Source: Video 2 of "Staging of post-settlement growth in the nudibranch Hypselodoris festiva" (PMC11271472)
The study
The authors rear the chromodorid sea slug Hypselodoris festiva in the laboratory from eggs to adults, at 22 °C in antibiotic-treated filtered sea water, and divide growth after settlement into stages using features visible from outside. Swimming veliger larvae are fed the alga Chaetoceros; larvae that have developed a foot are moved to dishes, and the adults' prey is the sponge Dysidea.

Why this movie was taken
It documents metamorphosis stage M1, which begins at settlement, about 21 days after hatching. It is a single view of one live, untreated animal under a stereomicroscope on a dark background, with no fluorescent marker or stain, so colours are those of the animal and its surroundings. Printed labels point to the velum, shell and foot in the first frame and to the digestive gland and mantle in the last. The paper says settling animals crawl on dish bottoms or sponge pieces; the material in view is not labelled. No clock or scale bar is seen in the two frames supplied; frame interval and playback speed are not given.

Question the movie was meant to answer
What happens to the larva's body and its labelled parts during this stage, and in what order?

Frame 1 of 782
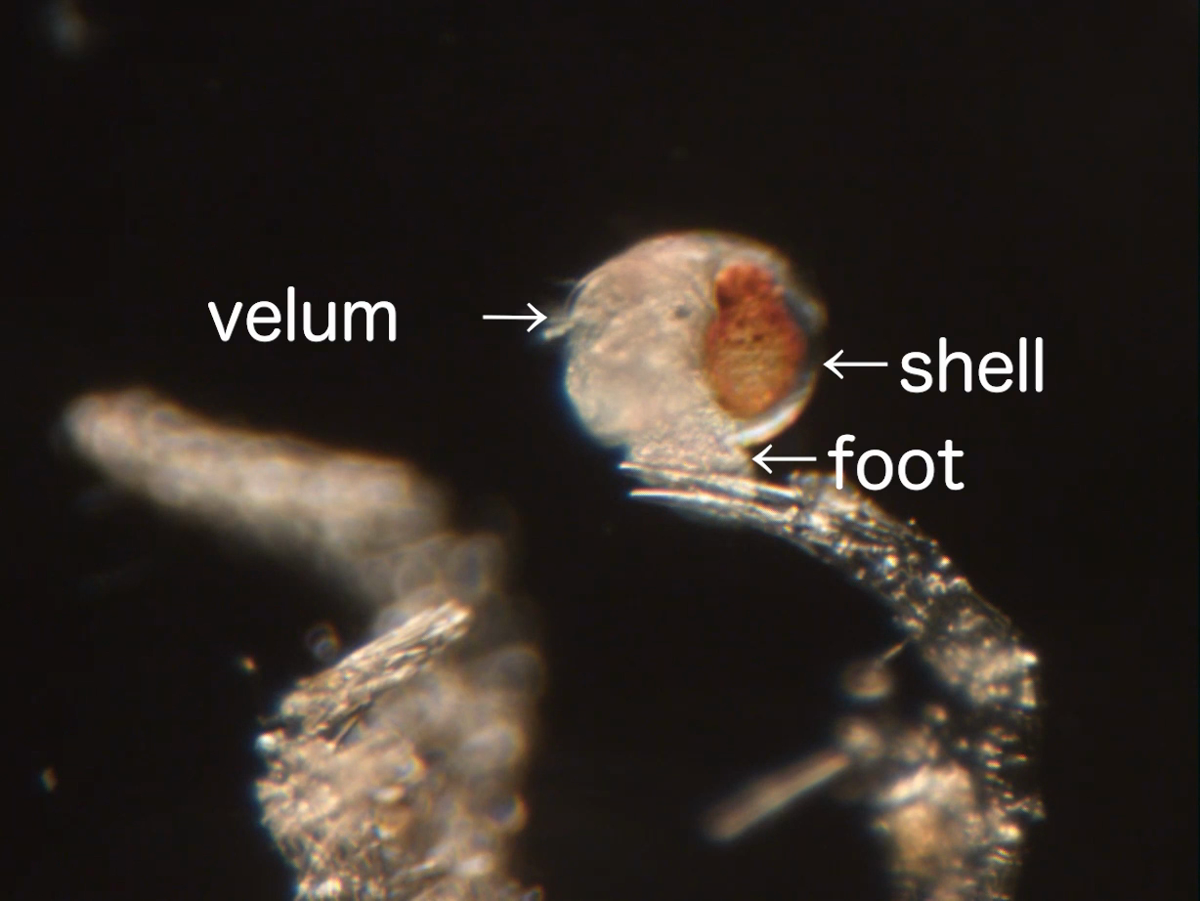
A larva of *Hypselodoris festiva* has just exchanged swimming for crawling and stands at the start of metamorphosis, with larval and juvenile organs present in one body. In a veliger, the velum is a ciliated lobe whose long compound cilia drive swimming and sweep in algae; the shell shelters the viscera, and the foot, which develops late, lets the animal test and hold a surface. In other nudibranchs, a cue, often from the adult's prey, triggers loss of the velum, release of the shell, and spread of the mantle over the back. The movie asks in what order those changes come here.

At this moment the animal is attached but still larval. Its foot is planted on the tip of a fibrous strand, possibly a skeletal fibre of the sponge *Dysidea*. Stiff ciliary tufts still project from the velum, so that organ is not yet fully lost. The transparent shell is clear only around the digestive gland at the rear; its edge cannot be followed over the pale rounded body, so how much of the soft tissue is still inside it is uncertain. Only the foot and the velar tufts are plainly outside. The bright crescent at the shell's base is probably its margin, although an operculum seen edge-on would lie in the same place. The densely pigmented mass is probably the digestive gland, and the small dark spot beside it is probably an eye.

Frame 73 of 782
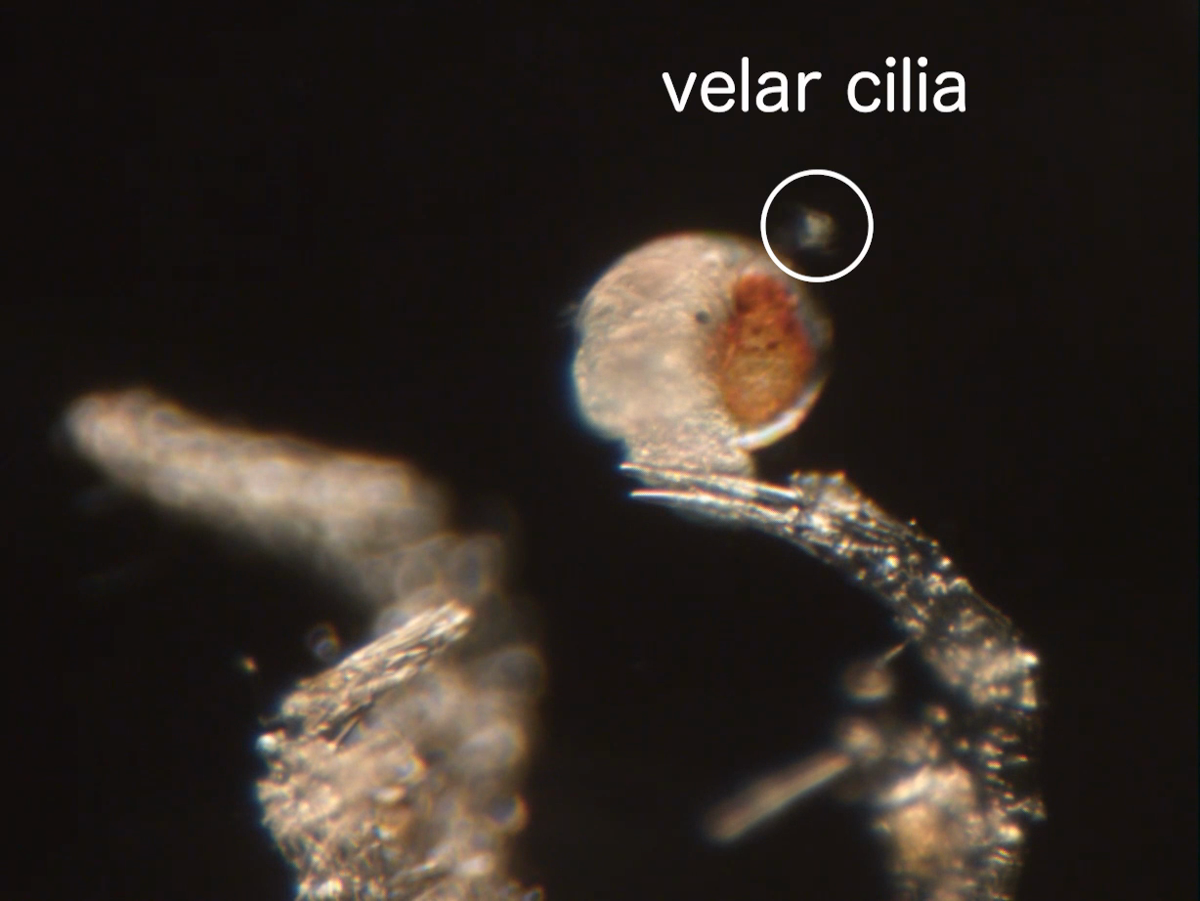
The larva has begun to dismantle its swimming organ while still holding on with its foot and wearing its shell. Ciliary wisps appear over the shell margin beside the digestive gland and sway there, and two compact clumps then come to float free; the one the authors circle as velar cilia is the brighter. Over the same frames the tufts that projected from the opposite side of the body shrink to a short, faint wisp, though a slight turn of the body could hide some of them. If the printed ×1 means real-time playback, these pieces came away within seconds, much too fast for gradual resorption.

In the nudibranch *Phestilla*, the large ciliated velar cells loosen from their neighbours and are cast off or swallowed, while supporting cells stay and join the head epidermis. The compact clumps here are probably whole ciliated cells, not bare cilia, and their swaying and changing shape suggest that the cilia still beat. They emerge beside the shell, away from the labelled tufts, so they may come from another part of the velum or have been carried there by ciliary currents.

Velar loss therefore starts before shell loss in this animal.

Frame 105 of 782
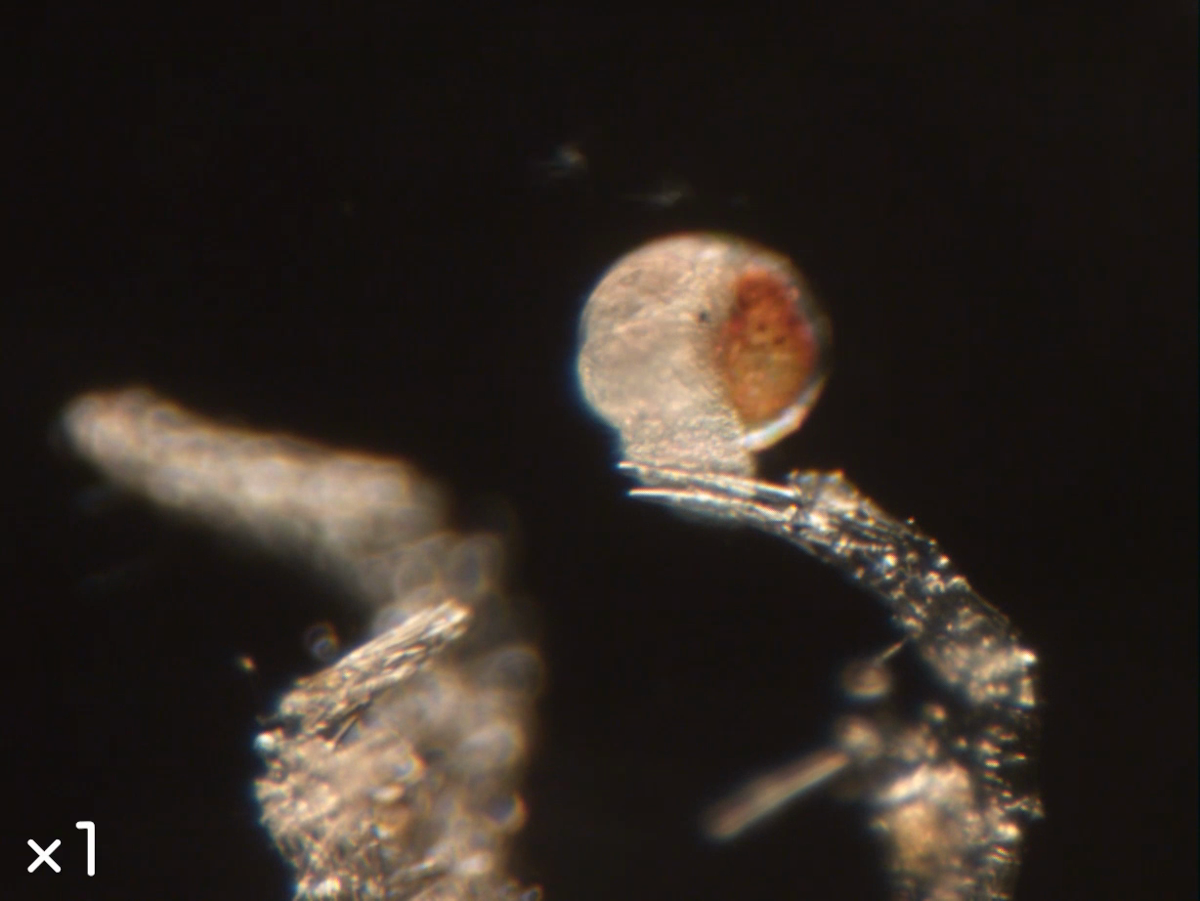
The larva keeps breaking up its velum, and the outline of its head is now smooth where a faint ciliary wisp still projected, so little or no ciliary fringe is left on the visible side. Two faint, streaked fragments hang in the water above the head, while the clump beside the shell is gone from its place. Two clumps were already free before the movie held still for the label, so these are probably the same pair carried forward over the head. The fragments move abruptly at the end of the hold, which may hide a cut, so I cannot exclude newly shed tissue.

Coming away in separate pieces fits loosening of junctions between ciliated cells better than casting off a whole lobe. The streaking probably reflects motion: drift, or cilia that keep beating after detachment.

The rest of the body barely changes. The foot still grips the strand and the shell still covers the digestive gland, so shedding the swimming cells needs neither shell release nor visible reshaping of the body.

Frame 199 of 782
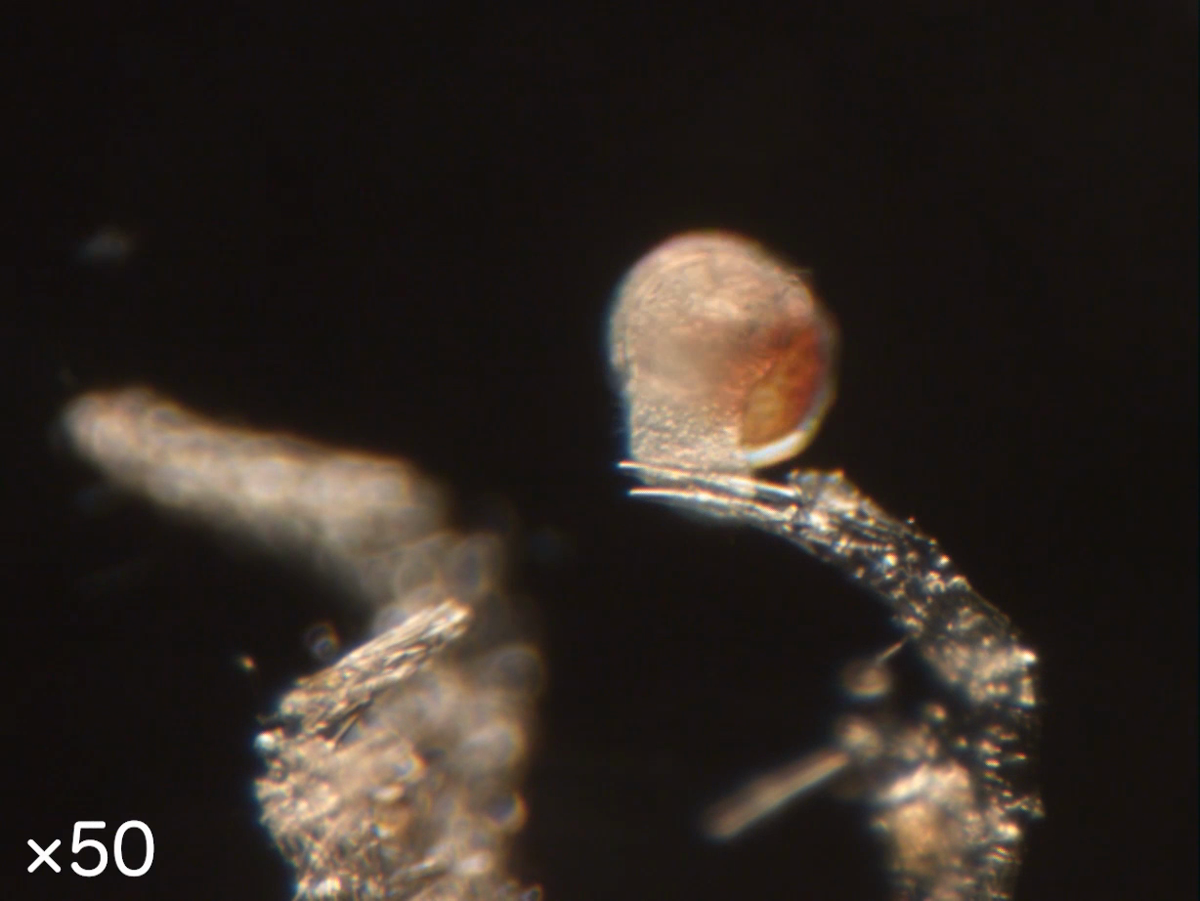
The larva's cast-off velar pieces now circulate around it. One drifts up and away from the head. The other reverses, moves back toward the body, passes close along its outer edge and then drifts off into the water on the far side. Because it can be followed almost continuously, this is a piece already shed, not a new one leaving the body. Its reversal and constantly changing shape suggest that its cilia still beat, or that ciliary currents around the animal carry it.

The body also changes posture. Over the later part of the ×1 stretch, and so within seconds if that is real time, the rounded body narrows by about a tenth and stands more upright above the planted foot. Pale tissue and a grey shadow spread over the upper digestive gland until the presumed eye is hard to tell from it. Muscle contraction turning the body against its fixed foot probably explains much of this. Early spreading of the mantle could look similar, but one view cannot separate them. Playback switches to ×50 only at the end. The shell's bright rim remains around the gland, so the shell has not been shed.

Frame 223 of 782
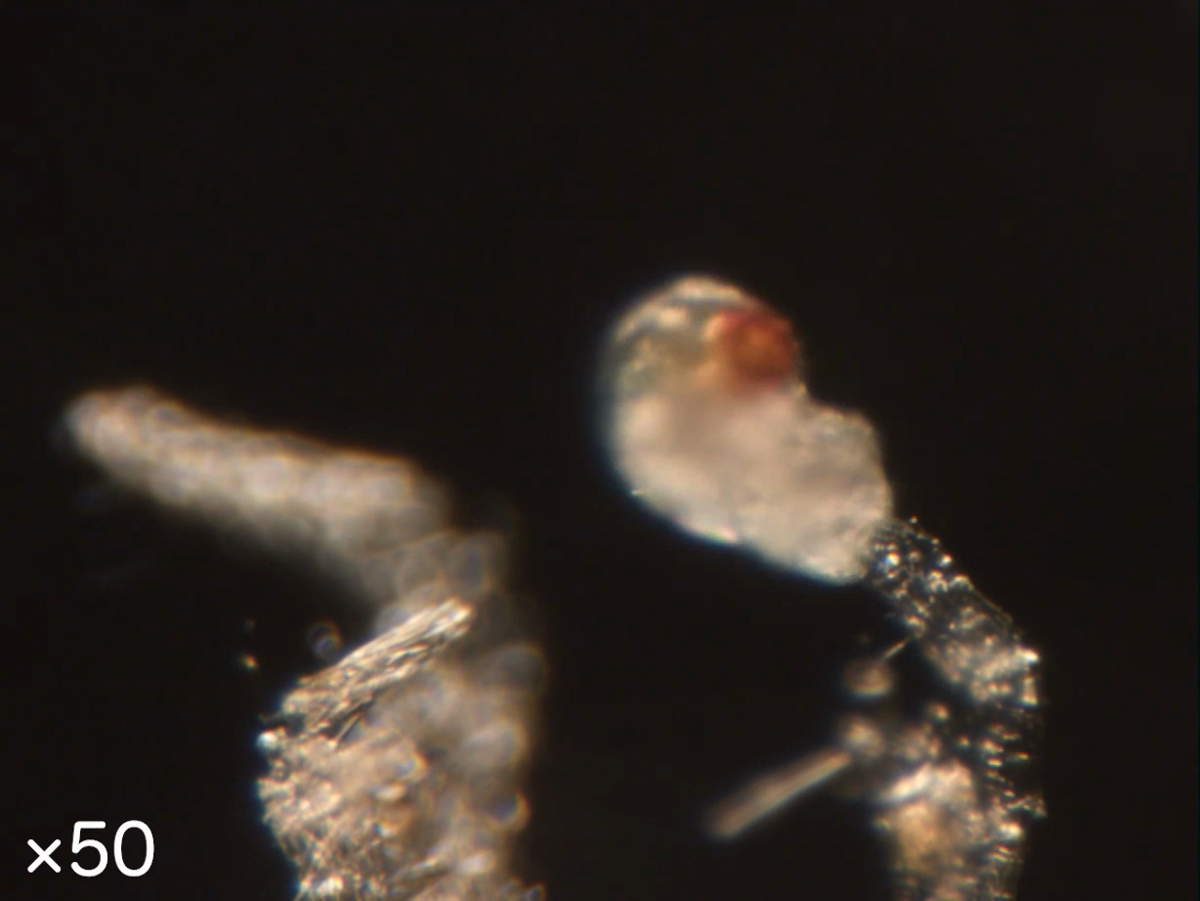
The larva keeps its foot on the strand while muscles work its body, then turns and shifts its weight down the strand. The foot stays planted at the fibrous tip for much of the interval while the body above leans, lifts and turns, its surface wrinkling in shifting folds. The pale tissue over the digestive gland recedes and returns, which favours posture over lasting mantle spread as the cause of the earlier veiling. Fine hairs along the foot's edge are probably its cilia.

Before it moves off, the animal makes a trial reach: its pale lower body stretches out beyond the strand and then draws back onto the tip. As it does so, a bright plate points out behind the foot, possibly the operculum. It then reaches again and at the end lies across the tip, its foot or front body extending toward the base of the strand and the gland swung to the top. Crawling by foot cilia and muscle probably combines with body contraction here.

A translucent, partly empty-looking zone lies beside a more compact gland during these reaches. The viscera may be pulling away from the shell wall, but the new angle and soft focus could produce the same look. The shell's bright rim is no longer clear at the end, yet no separate shell appears, so shedding cannot be inferred.

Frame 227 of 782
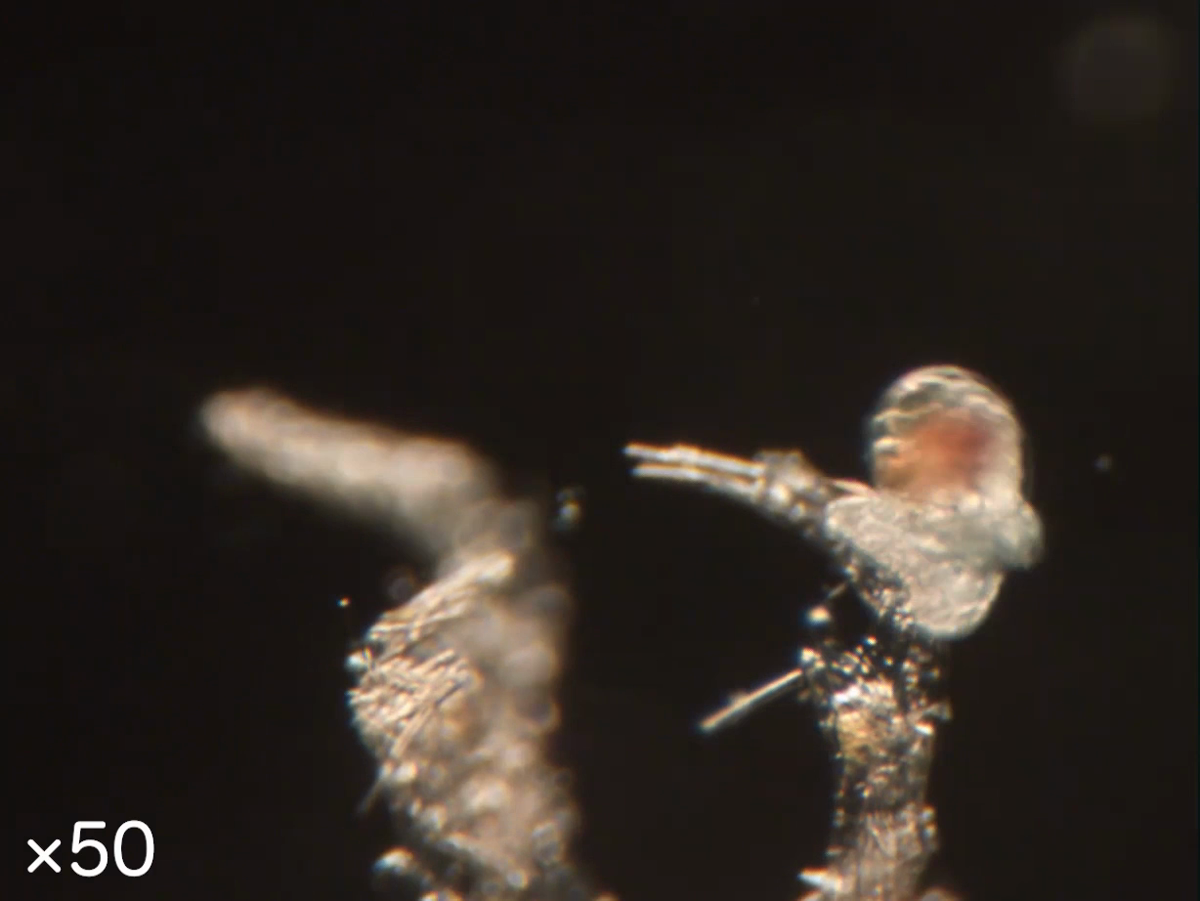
The animal crawls away from the tip of the strand with its shell still on. It first stretches its foot lengthwise under the body, then turns so that its pale front end lies lower on the strand, leaving the paired fibre ends exposed behind it. A foot that can hold on and carry the shell through such turns is already working as the juvenile's crawling organ. Foot cilia probably supply the glide and muscle the bending.

Ragged tissue fringes the front of the head in the side-on view, and a feathery clump floats free beneath the foot. Both look like velar tissue, so the velum is probably not yet fully shed, although the loose clump could be an older piece or debris.

The side-on view also settles an earlier doubt: the rounded shell and its bright margin are plain above the foot, and the digestive gland fills the shell's rear almost to the wall. The empty-looking zone I noted before was therefore probably mostly viewing angle, not lasting visceral retraction.

At the end, clear gaps and ridges appear around the top of the gland. The viscera or mantle may be starting to draw away from the shell, but rotation could also explain this. The animal looks smaller because the view is wider.

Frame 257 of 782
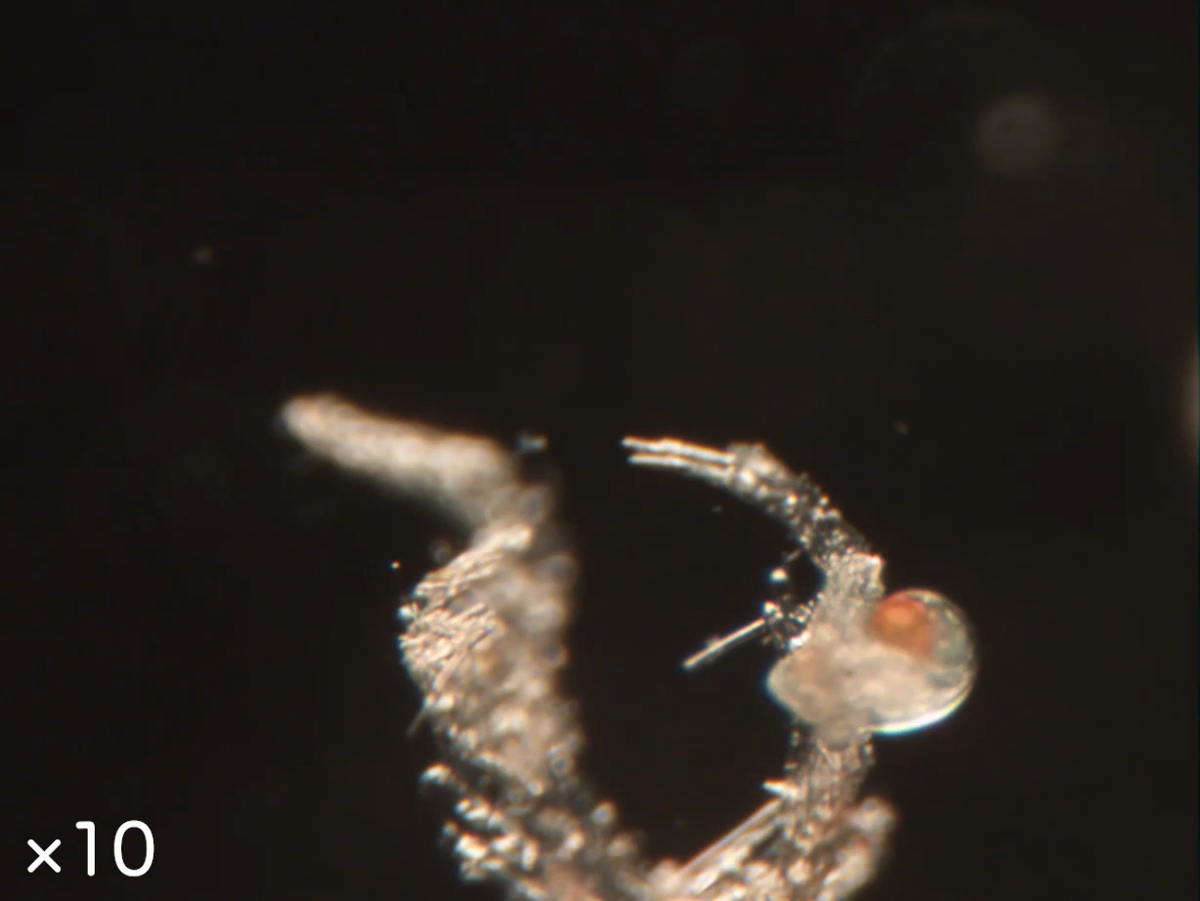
The larva keeps its operculum as well as its shell after shedding some of its velar cells, and crawls on toward the base of the strand. The operculum, the lid that closes the shell when a veliger withdraws, appears edge-on as a thin plate projecting behind the foot. Because the rear of the foot carries it, its position beside the strand tip shows that the animal is heading down, away from the tip. Once playback slows to ×10, the plate is no longer clear, but turning and soft focus could hide it, so I cannot call it lost.

The digestive gland now sits as a compact mass with clear space between it and the rounded shell wall. This gap persists through several body angles, so my last note probably gave viewing angle too much credit: the viscera are likely drawing away from the shell. In other nudibranchs, mantle and retractor muscle detach from the shell before it is cast off; neither attachment is resolved here. The shell still encloses the gland.

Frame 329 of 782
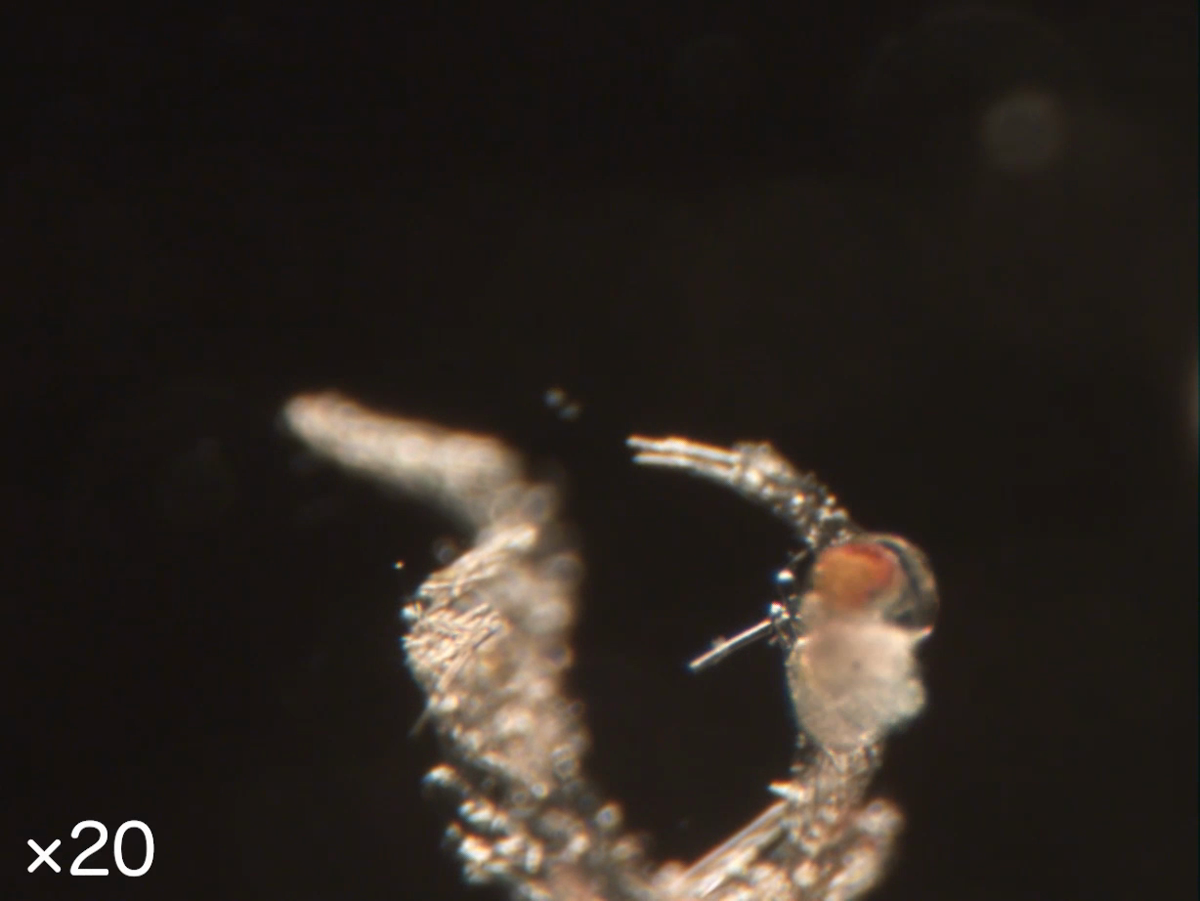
The larva sheds another burst of velar tissue, then draws more of its body out of the shell. Its front margin first turns ragged, with small pieces clinging to it. Two clear pieces then come away one after the other and drift toward the strand tip, and the margin becomes smooth and rounded. Some of this could be debris from the strand, but the frayed head edge points to loosened ciliated cells, so velar shedding overlaps with the gap opening inside the shell. The operculum is still on: as the body turns, a thin plate behind the foot swings from edge-on to a narrow oval beside the gland.

The body then holds almost still, stretched along the strand with an eye in view, while fine lines or folds show between viscera and shell wall, perhaps mantle coming loose. Finally it turns, and the shell sits like a cap over the rear, with a dark, apparently empty crescent beside the digestive gland and pale tissue bulging past the rim. This strengthens the case for detaching viscera, although rotation exaggerates the gap. Foot grip and body-wall contraction probably supply the pull. The gland is still inside, so the shell is not yet cast off.

